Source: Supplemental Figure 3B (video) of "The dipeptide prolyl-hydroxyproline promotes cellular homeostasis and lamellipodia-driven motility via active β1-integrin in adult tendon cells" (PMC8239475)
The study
The authors add the dipeptide prolyl-hydroxyproline (Pro-Hyp) to adult tenocytes and tendon progenitor cells from mouse Achilles tendon and examine growth, differentiation, matrix production, shape and movement.

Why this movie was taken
It belongs to the time-lapse series on adult tenocytes, an established line from Scx(flox/flox)/ScxGFP mice that also lack p53 or p21 (the text does not say which for this movie). The frame label reads "Untreated", so this is a control without Pro-Hyp; in the treated dishes peptide was added at 4 h. Experiments used medium with 5% dialyzed serum at 37 °C and 5% CO2. Single panel, greyscale transmitted light, 10× objective, no fluorescent marker shown. One image every 10 min for 15 h; the printed clock runs 00:00 to 15:00 (hours:minutes). Scale bar 100 µm.

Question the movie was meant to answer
How do the shape, edges and position of tenocytes change, if at all, over 15 h without the peptide?

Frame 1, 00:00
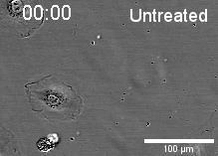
Tenocytes are the fibroblasts that build and maintain tendon collagen; here a few of them sit on a flat dish, where they grip the substrate through integrin adhesions. In fibroblasts generally, actin polymerising at the margin pushes out a thin lamellipodium, adhesions anchor it, and myosin pulls the rest of the cell in. Movement requires one side to win this contest; if all sides push and pull equally, the cell spreads and stays put. Pro-Hyp, a collagen breakdown product, is being tested for effects on this machinery, and this untreated dish shows what the cells do without it.

At the start, the central tenocyte is well spread, roughly 85 by 65 µm, so its adhesions are already established. Its nucleus lies near the middle within a collar of granules, probably vesicles and other organelles, surrounded by a broad, thin lamella. Short, dense ridges on several sides of the margin suggest ruffles or folded edges, with no clear single front or tail; one frame cannot say which are advancing. A second spread tenocyte lies partly in view at the upper left. Below the central cell sits a compact, granular, rounded body, perhaps a dying or poorly attached cell. Its refractile partner is probably a second optical image rather than another cell, because many substrate specks carry a companion on the same side. Neighbours are sparse, so the central cell has open substrate around much of its edge.

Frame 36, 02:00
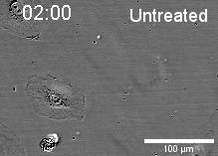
The central tenocyte keeps remodelling its edge without committing to a direction. The dense ridge at its upper-left corner lasts about 20 min and has faded by 00:30, leaving a smooth, thin lamella, but a short ridge is back at that corner by 00:40 and a longer one runs down the left margin by 00:50. Short ruffles then form and fade there, along the upper margin and at the opposite, lower-right end. This turnover fits lamellipodia that repeatedly extend, fail to anchor and fold back, so protrusion is active but not concentrated at one front.

The cell still measures about 85 by 65 µm. Its nucleus appears to shift about 4 µm, but many substrate specks shift the same way by about 2.5 µm, so true displacement is very small. The granules, however, spread from a round collar into a band running upper left to lower right, perhaps an early internal axis aligned with stress fibres or microtubules, which are not visible here.

The upper-left tenocyte also ruffles, most persistently at its lower corner. The rounded body stays compact and does not spread.

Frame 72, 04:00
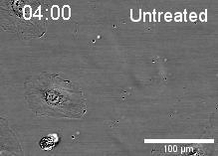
Both tenocytes keep protruding along changing stretches of their edges, and neither turns this into travel. Around the central cell, short ruffles move from the upper margin to the left side, then to the lower and upper-right edges, while its body stays about 90 by 65 µm. Its nucleus shifts only about 3 µm beyond the substrate specks, so Rac-driven actin assembly is probably switching on in local bursts with no lasting front.

The upper-left tenocyte shows a more coordinated burst. Its lower margin is nearly smooth at 03:00, carries a continuous ridge over 60 µm long at 03:20, then breaks up until only its lower corner is folded at 04:00. The central cell's edge does not sharpen with it, so this is probably a real lamellipodial fold rather than focus.

The central cell's granules are back in a compact collar, so the internal axis suggested earlier did not last. Treated dishes receive peptide at this time point; here the undirected baseline simply continues.

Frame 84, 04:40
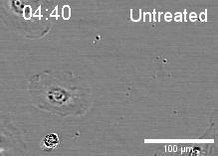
The central tenocyte still spends its protrusive activity on local, short-lived folds and does not travel. By 04:20 ridges stand on its left and upper-right margins. Ten minutes later they have faded and a smooth rim bounds its right side, and by 04:40 small folds lie at the upper left while the lower margin is scalloped. Lamellipodia probably keep lifting and collapsing before adhesions can hold them. The cell stays about 90 by 65 µm, and although its nucleus shifts about 7 µm, substrate specks shift almost as far the same way, leaving 2-3 µm.

The upper-left tenocyte's corner ridge extends into a curved rim along its lower margin by 04:30, then shortens again, so its local burst recurs without a lasting advance.

Focus changes at 04:10, which accounts for the common shift, and the perinuclear granules look coarser afterwards. That makes my earlier inference of a transient granule axis less secure. In the same refocusing the specks and their companions swap contrast and the rounded body becomes a single disc, which supports a doubled image of one body. It remains unspread.

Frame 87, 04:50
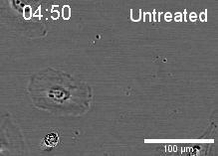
The central tenocyte has shifted its edge activity again without moving. The folds at its upper left have given way to a thin rim, while short ridges now stand along its right margin, which was smoother ten minutes ago. This fits lamellipodia collapsing on one side as others lift elsewhere. The cell still spans about 90 by 65-70 µm, and its nucleus moves only about 2 µm, so no front has taken over.

The upper-left tenocyte's corner ridge becomes shorter but stays within about 2 µm of its earlier place, so the fold is flattening or contracting along its length while the edge neither gains nor clearly loses ground.

The fuller outline around the central cell is weaker evidence: the background darkens and the thin edges of neighbours sharpen at the same moment, so focus or illumination probably explains much of it. It does show more clearly a flat cell at the lower left, leaving less open substrate on that side than I first implied, though the two do not touch. The rounded body remains unspread.

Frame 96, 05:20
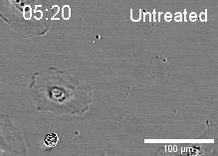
The central tenocyte keeps relocating its protrusive activity every ten minutes or so. Folds on its upper-right margin at 05:00 give way to ridges on the left, right and lower-left by 05:10. At 05:20 a roughly 20 µm ridge runs down its upper-left side, short folds cap the top and the lower-right edge is scalloped, while the right rim has smoothed. Several margins are active together, so contractile pull is probably balanced and no front wins: the cell still spans about 90 by 67 µm, and its nucleus shifts less than 2 µm.

The upper-left tenocyte's corner fold persists at 05:00, lies along the lower margin at 05:10, then returns to the corner, still without net advance.

The lower-right tenocyte seems more dynamic. The dark tip of its thin process swings about 8 µm sideways, toward the central cell, while keeping almost the same reach, and condenses into a compact fold by 05:20. Its terminal adhesions have probably shifted to that side rather than let go, although focus may contribute.

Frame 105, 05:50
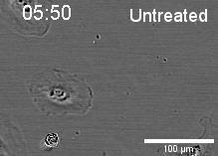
The central tenocyte keeps cycling its protrusions without polarising. The long upper-left ridge is gone by 05:30, when only fine scallops ring the cell. Short folds then rise on the left and lower left at 05:40, and by 05:50 the clearest ridge, about 20 µm long, stands on the opposite, right margin. The cell still spans about 90 by 65 µm and its nucleus moves less than 2 µm, so each burst of actin assembly probably ends before its adhesions mature enough to bias traction.

The upper-left tenocyte again extends its corner fold into a continuous rim along the lower margin by 05:40, which then curves around the corner. The rim appears before the background darkens, so it is probably real folding or thickening, but the edge gains almost no ground.

The lower-right tenocyte's process now ends in a rounded lobe about 15 µm wide, reaching slightly beyond the earlier dark tip. The compact fold at its end has probably opened and respread as a small terminal lamella, still leaning toward the central cell.

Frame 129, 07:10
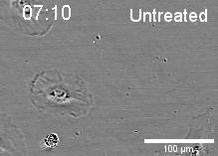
The central tenocyte now sustains activity on one side for about an hour, yet still gains no ground. Folds rise along its upper-left margin by 06:10, break into knobs and inward-running ridges by 06:50, and re-form as a scalloped rim by 07:10. This outlasts the earlier bursts, so actin assembly there is probably more persistent, while retrograde flow and weak anchorage carry the folded membrane back. The inward ridges could be such folds or tension lines along actin bundles. The cell spans about 90 by 67 µm, and its nucleus moves about 1 µm relative to the specks.

The lower-right tenocyte shows the clearest net protrusion. Its narrow process widens stepwise from 06:10 into a sheet about 30 µm across, reaching roughly 12 µm farther out. This supports the respreading suggested at 05:50; a lamella is probably holding its adhesions, though its body remains mostly out of view.

The upper-left tenocyte's rim again thickens, at 06:40-06:50, with little advance.

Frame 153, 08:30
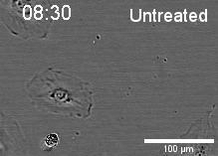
The central tenocyte's protrusion on its upper-left side does not become a lasting front; its strongest folding passes to the opposite end. The upper-left rim collapses to a short fold at 07:20, re-forms as a smooth arc at 07:30, then weakens. By 07:40 a strong fold stands at the lower-right corner; it dips at 07:50, then holds that corner and reaches about 17 µm along the right margin by 08:30, outlasting most earlier folds. A thin edge now lies perhaps 5 µm farther out on the left, yet the nucleus moves only about 3-4 µm, so opposing tractions probably still nearly cancel. The oblique ridges inside the upper-left lamella persist for about an hour while the rim cycles, favouring tension lines along actin bundles over collapsing ruffles.

The lower-right tenocyte trades its blunt sheet for a tapered process: its upper-left corner retreats roughly 14 µm while its base broadens. The anchorage I inferred at 07:10 was therefore only partial.

The upper-left tenocyte's lower rim thickens by 08:10, then splits into two folds.

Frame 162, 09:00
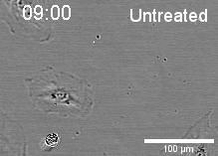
The central tenocyte again passes protrusive activity between opposite ends. Its lower-right fold shrinks to a knob by 08:40, just as a sharp ridge about 17 µm long stands on the upper-left margin. By 08:50 that ridge has broken into knobs, while short folds rise along the top and at the lower right. The upper-left corner finishes a few µm farther out, but the nucleus moves less than 2 µm, so this is local spreading, not travel. One oblique ridge in the upper-left lamella outlasts these folds, then shortens by 09:00, still fitting a tension line. The perinuclear granules flatten into a band, though focus could contribute.

The upper-left tenocyte's corner advances about 5 µm as a thin edge before a fold re-forms there, suggesting that extension precedes folding.

The lower-right tenocyte's tip retracts about 7 µm by 08:40, then holds, as if its terminal adhesion released and a more basal one took the load.

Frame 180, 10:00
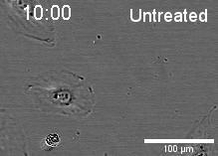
The central tenocyte keeps trading local retraction against re-extension. By 09:20-09:30 its left margin has drawn in to a notch, met by a tapering ridge from the nuclear region, perhaps an actin bundle pulling there. A smooth lamella refills the upper-left side at 09:40, and by 10:00 short folds stand on the left, upper-right and right margins. The nucleus shifts only about 3 µm relative to the specks, toward the right. The granule band seen at 09:00 is a rounded collar again by 09:10, so it was not a lasting axis.

The upper-left tenocyte makes a clearer gain. A thin edge moves its lower corner out by roughly 10 µm by 09:50, then a ridge about 40 µm long strengthens along its lower margin. This supports extension before folding and exceeds its earlier small advances, though darker illumination at 10:00 may exaggerate the ridge.

The lower-right tenocyte's tip advances about 7 µm, recovering its earlier loss, so its terminal adhesions have probably re-formed.

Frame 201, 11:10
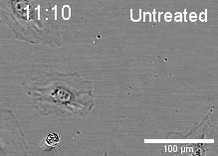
The upper-left tenocyte is now turning protrusion into probable travel. Its long ridge collapses by 10:10, short folds then lead the lower corner outward until about 10:40, and a thin edge still holds roughly 8 µm of new ground at 11:10 after the folds have faded. The lower margin also sits farther out, and more of its nucleus comes into view while the substrate specks stay put, so the body is probably following, with new adhesions carrying traction. My early view that this cell only fluctuates no longer holds.

The lower-right tenocyte's narrow tip draws back slightly while a thin sheet spreads about 30 µm from its base toward the central cell, already hinted at by 10:50. Adhesion and actin assembly have probably shifted to that side.

The central tenocyte stays put, its nucleus moving about 2 µm. Its smooth left rim at 10:30 gives way to tapering ridges, probably actin bundles or retraction fibres where the lamella drew in between anchored points; oblique ridges at the opposite end suggest balanced tension.

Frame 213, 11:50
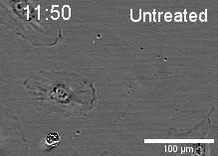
The upper-left tenocyte stops gaining ground and folds its new front back. A short ridge stands at its lower corner at 11:20, a thin edge replaces it by 11:30, perhaps 3 µm farther out, and a fold then forms about 5 µm behind that edge by 11:40. By 11:50 a ridge about 60 µm long curves around the corner, though darker illumination exaggerates it. Retrograde flow probably now matches actin assembly there. The ground won earlier holds, but the nucleus does not follow, so the travel I called probable at 11:10 has at least paused.

The central tenocyte refills its drawn-in left margin with a smooth lamella by 11:30, then folds both ends, with a ridge of about 25 µm on the right. Its oblique lower-right ridges fade, suggesting that tension there relaxed. It spans nearly 100 µm, yet its nucleus moves only 3-4 µm, toward the upper left.

The lower-right tenocyte keeps its basal sheet, and a smooth concave edge replaces the notch beside its process, consistent with tension between anchored points.

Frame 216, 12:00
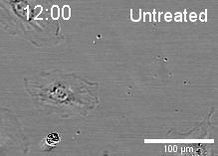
The central and upper-left tenocytes both break down the folds they had just built, without clearly gaining or losing ground. In the upper-left cell, the long ridge around the lower corner shrinks to a short rod, about 15 µm long and a few µm farther inward, while a faint thin edge remains outside it. The folded membrane is probably being carried back and flattened as the anchored lamella stays put. Brighter illumination weakens ridges everywhere, so the collapse may look more complete than it is.

The central tenocyte replaces its right-hand ridge with an angular margin: a nearly straight upper-right edge meets a corner, and fine ridges run behind it. This suggests tension between anchored points, partly reversing the relaxation I inferred at 11:50. Its left fold also thins to a smooth edge, yet the nucleus moves less than 2 µm, so pull still seems balanced.

The lower-right tenocyte holds its concave edge, while the end of its basal sheet becomes a short oblique fold without reaching farther out.

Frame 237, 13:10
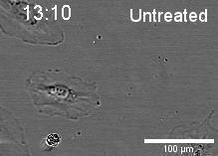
The upper-left tenocyte's body is now catching up with the ground its front won earlier. Its lower-right perinuclear granules move stepwise about 5 µm toward the leading corner, beyond the substrate specks' shift, while the margin gains almost nothing. Myosin contraction against anchored front adhesions probably pulls the body forward, so the pause I inferred at 11:50 did not last. The margin keeps folding: separate ridges at 12:10 fade, then an arc re-forms at the corner by 12:30-12:40 and joins a long, smooth rim by 13:10, which darker illumination sharpens.

The central tenocyte develops an internal axis. From 12:20 its perinuclear region flattens, and ridges from both ends run toward opposite margins. Their persistence for nearly an hour suggests actin bundles under tension, more convincing than the earlier granule bands. Folds shrink to compact knobs at the left tip, then the right, while the nucleus shifts only 3-4 µm; the cell is elongating its tension, not choosing a front.

The lower-right tenocyte's concave edge fills with a faint sheet, probably a new lamella.

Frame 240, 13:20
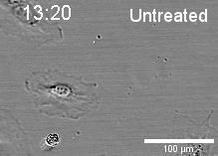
The upper-left tenocyte dismantles its long front fold within ten minutes. The rim that followed its lower margin shrinks to a rod about 17 µm long at the leading corner, 2-3 µm farther in, with only faint traces of the edge below. As at 12:00, folded membrane has probably flattened or been drawn inward; brighter illumination weakens the rest, so real retraction is uncertain. Its perinuclear granules barely move, so body advance has paused.

The central tenocyte shifts its folding again: the upper folds and lower-right knob fade, while a curved ridge stands at the left tip and a fine ridge ends in a knob at the upper right. Its long axis persists, consistent with tension between opposite ends. The nucleus appears 3-4 µm nearer the upper right, but a focus change sharpening its outline makes this doubtful.

The lower-right tenocyte shows a thin edge running obliquely from its process, up to 20 µm beyond the previous arc. This is probably a rapid lamellar extension, though focus may reveal membrane already present.

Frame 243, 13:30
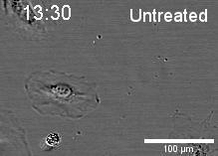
The upper-left tenocyte has now lost the last visible fold at its leading corner. The rod seen at 13:20 is gone, although darker illumination has usually sharpened such ridges, so the membrane has probably flattened or been drawn back. Its thin edge cannot be traced, leaving retraction uncertain, and its granules have not advanced.

The central tenocyte passes its folding along its right end: the upper-right knob is gone, and a dense ridge about 10 µm long stands lower on that margin, while the left-tip ridge shrinks to a knob. A smooth rim encloses most of a cell about 105 by 70 µm, though focus sharpens it. Ridges still run from both ends of the nucleus, which moves less than 1 µm beyond the specks, so tension probably remains balanced along this axis.

The lower-right tenocyte holds the ground it took ten minutes ago. Its new edge is fainter in places and its outer corner lies beside a stationary speck, but a left flank now runs from that corner back to the base, enclosing a sheet nearly 40 µm wide. This favours a real lamella, probably held by new adhesions, over membrane merely revealed by focus. Its process keeps its tip at one side of the sheet.

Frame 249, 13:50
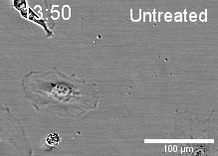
The upper-left tenocyte abruptly gives up its spread shape. Between 13:30 and 13:40 its broad lamella collapses into a thick, refractile spindle, with its lower edge drawing in by roughly 25-30 µm. The spindle then narrows, and by 13:50 a thin neck ends in a small splayed tip about 5 µm farther out, still roughly 15 µm short of the former leading corner. Adhesions along the flanks and at the corner probably released together under myosin tension, so the whole sheet recoiled and only a narrow tip remains tethered; much of the ground won earlier is lost. The last fold's disappearance at 13:30 may have been a prelude. Fibroblasts are known for transient protrusions and abrupt retractions (PMC10881163), and partial loss of adhesion can by itself trigger actomyosin-driven rounding (PMC10165398), so sudden detachment is plausible. Early mitotic retraction or injury is also possible, and the body is partly hidden.

The change is local and real: specks stay sharp, the central tenocyte remains spread and the lower-right tenocyte keeps its new sheet. The central cell's right-hand ridge fades and a weaker fold re-forms nearby, while its left rim reaches perhaps 4 µm outward; its nucleus moves only about 2 µm.

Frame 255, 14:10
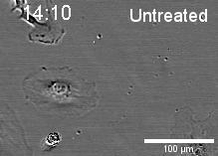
The upper-left tenocyte recovers from its collapse by respreading from its tethered tip. The narrow tip opens into a faint fan by 14:00, reaching about 10 µm beyond the previous tip. By 14:10 the fan is roughly 50 µm wide and gains no more ground, but its margin carries strong folds, only partly explained by darker illumination. This order again favours extension before folding. The fan stops almost where the old lamella ended, so the cell has re-covered part of its former footprint rather than taken new ground, perhaps guided by adhesions or matrix left there. Released membrane and a fall in tension probably help Rac-driven actin assembly do this. The two dark spots inside the fan may be vesicles or dorsal folds. Such quick, directed respreading makes injury less likely than I allowed at 13:50. It does not exclude division, because dividing cells keep some adhesions that guide their respreading (PMC10165398), and most of the body is hidden.

The central tenocyte stays spread: its folding passes from the left tip to a dense upper-left knob, and its right ridge fades. Its nucleus shifts only about 3 µm beyond the specks.

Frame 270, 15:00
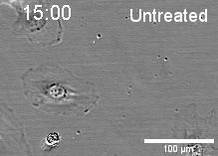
The upper-left tenocyte completes its recovery by reflattening its body behind the respread margin. Its refractile spindle broadens by 14:20, and by 14:30 a flat, granular perinuclear region stands there. The fan gains only 2-3 µm at its tip, but becomes a wide, arc-edged lamella, so adhesions are probably holding it. The two dark spots persist and drift about 10 µm back toward the other granules, which favours vesicles carried inward over folds. A bright curved edge lies beyond the body from 14:40; it could be a neighbour, this cell's rear or a rounded daughter, so division stays open.

The lower-right tenocyte keeps the broad sheet it put out at 13:20. Its upper margin arches a few µm higher by 14:20-15:00 while the old process beside it becomes faint, so the lamella has probably taken over as this cell's main protrusion.

The central tenocyte's nucleus moves about 6 µm toward the lower left by 14:40, then nearly holds, while the outline hardly changes. A tapered ridge trails from its right side, suggesting that unequal actomyosin tension repositioned it internally. Folding passes from the upper margin to the lower ends by 15:00. Without peptide, this cell has remodelled for 15 h with little net travel, while its neighbour collapsed and respread.

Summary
Tenocytes grip the dish through integrin adhesions, push out lamellipodia by actin assembly, and pull inward with myosin; they travel only when one side wins. The central tenocyte kept these forces nearly balanced: its short folds came and went around the margin, often within 10-20 min. Two longer bouts, at the upper left (06:10-07:10) and then the lower right (about 07:40-08:50), each lasted about an hour without producing a front. The cell lengthened from about 85 to 110 µm, and from 12:20 ridges along its long axis suggested tensed actin bundles. Relative to the substrate specks its nucleus ended only about 5 µm from its start; most of its apparent shift came with the refocusing at 04:10.

The upper-left tenocyte was more directional. Its leading corner gained about 15 µm from about 09:00 to 11:10, and its perinuclear granules followed by 13:10. It collapsed into a spindle at 13:40, fanned out from its tethered tip over its old footprint by 14:10, and reflattened by 15:00. The lower-right tenocyte remodelled a narrow process for hours, then put out a broad sheet at 13:20 that was still there at 15:00. The single rounded body never spread.

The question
The movie answers the question partly. Without peptide, tenocyte edges remodel continually, while change in shape and position varies between cells. The central tenocyte gives the clearest evidence: at 00:00, 05:20, 10:00, 13:10 and 15:00 its folds occupy different margins, and it enlarges and elongates with little net travel. The upper-left cell shows that untreated cells can also advance, collapse and respread (10:00, 13:10, 13:40-15:00). If the granular region at 15:00 belongs to the original cell, its body moved roughly 40 µm relative to the specks. With one complete cell and partly hidden neighbours, the movie cannot give a typical speed, and without a treated dish it says nothing about Pro-Hyp's effect. Focus and illumination changes make thin edges uncertain.

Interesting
1. The upper-left tenocyte collapsed within 10 min and respread from a tethered tip, stopping almost where its old margin had been. This could be detachment during migration, with retraction promoting protrusion, or division: a bright curved edge beyond the body could be a daughter. The shape change is certain, its cause is not. A wider field with histone and paxillin reporters would separate these.

2. Thin edges sometimes advanced before folds formed behind them (09:00, 09:50, 14:00-14:10). Extension may outrun adhesion, so that unanchored membrane lifts and is carried back. I am moderately confident of the order, less of the mechanism. Faster imaging of actin and paxillin, with Rac or myosin inhibition, would test it.

3. The central tenocyte enlarged and gained an axis without choosing a front, and its nucleus then shifted about 6 µm by 14:40 while its outline hardly changed. Tension may align a cell before it polarises, or growth through the cell cycle may enlarge it. The axis is fairly convincing, its meaning speculative. Actin and cell-cycle reporters, traction microscopy and longer tracking would help.

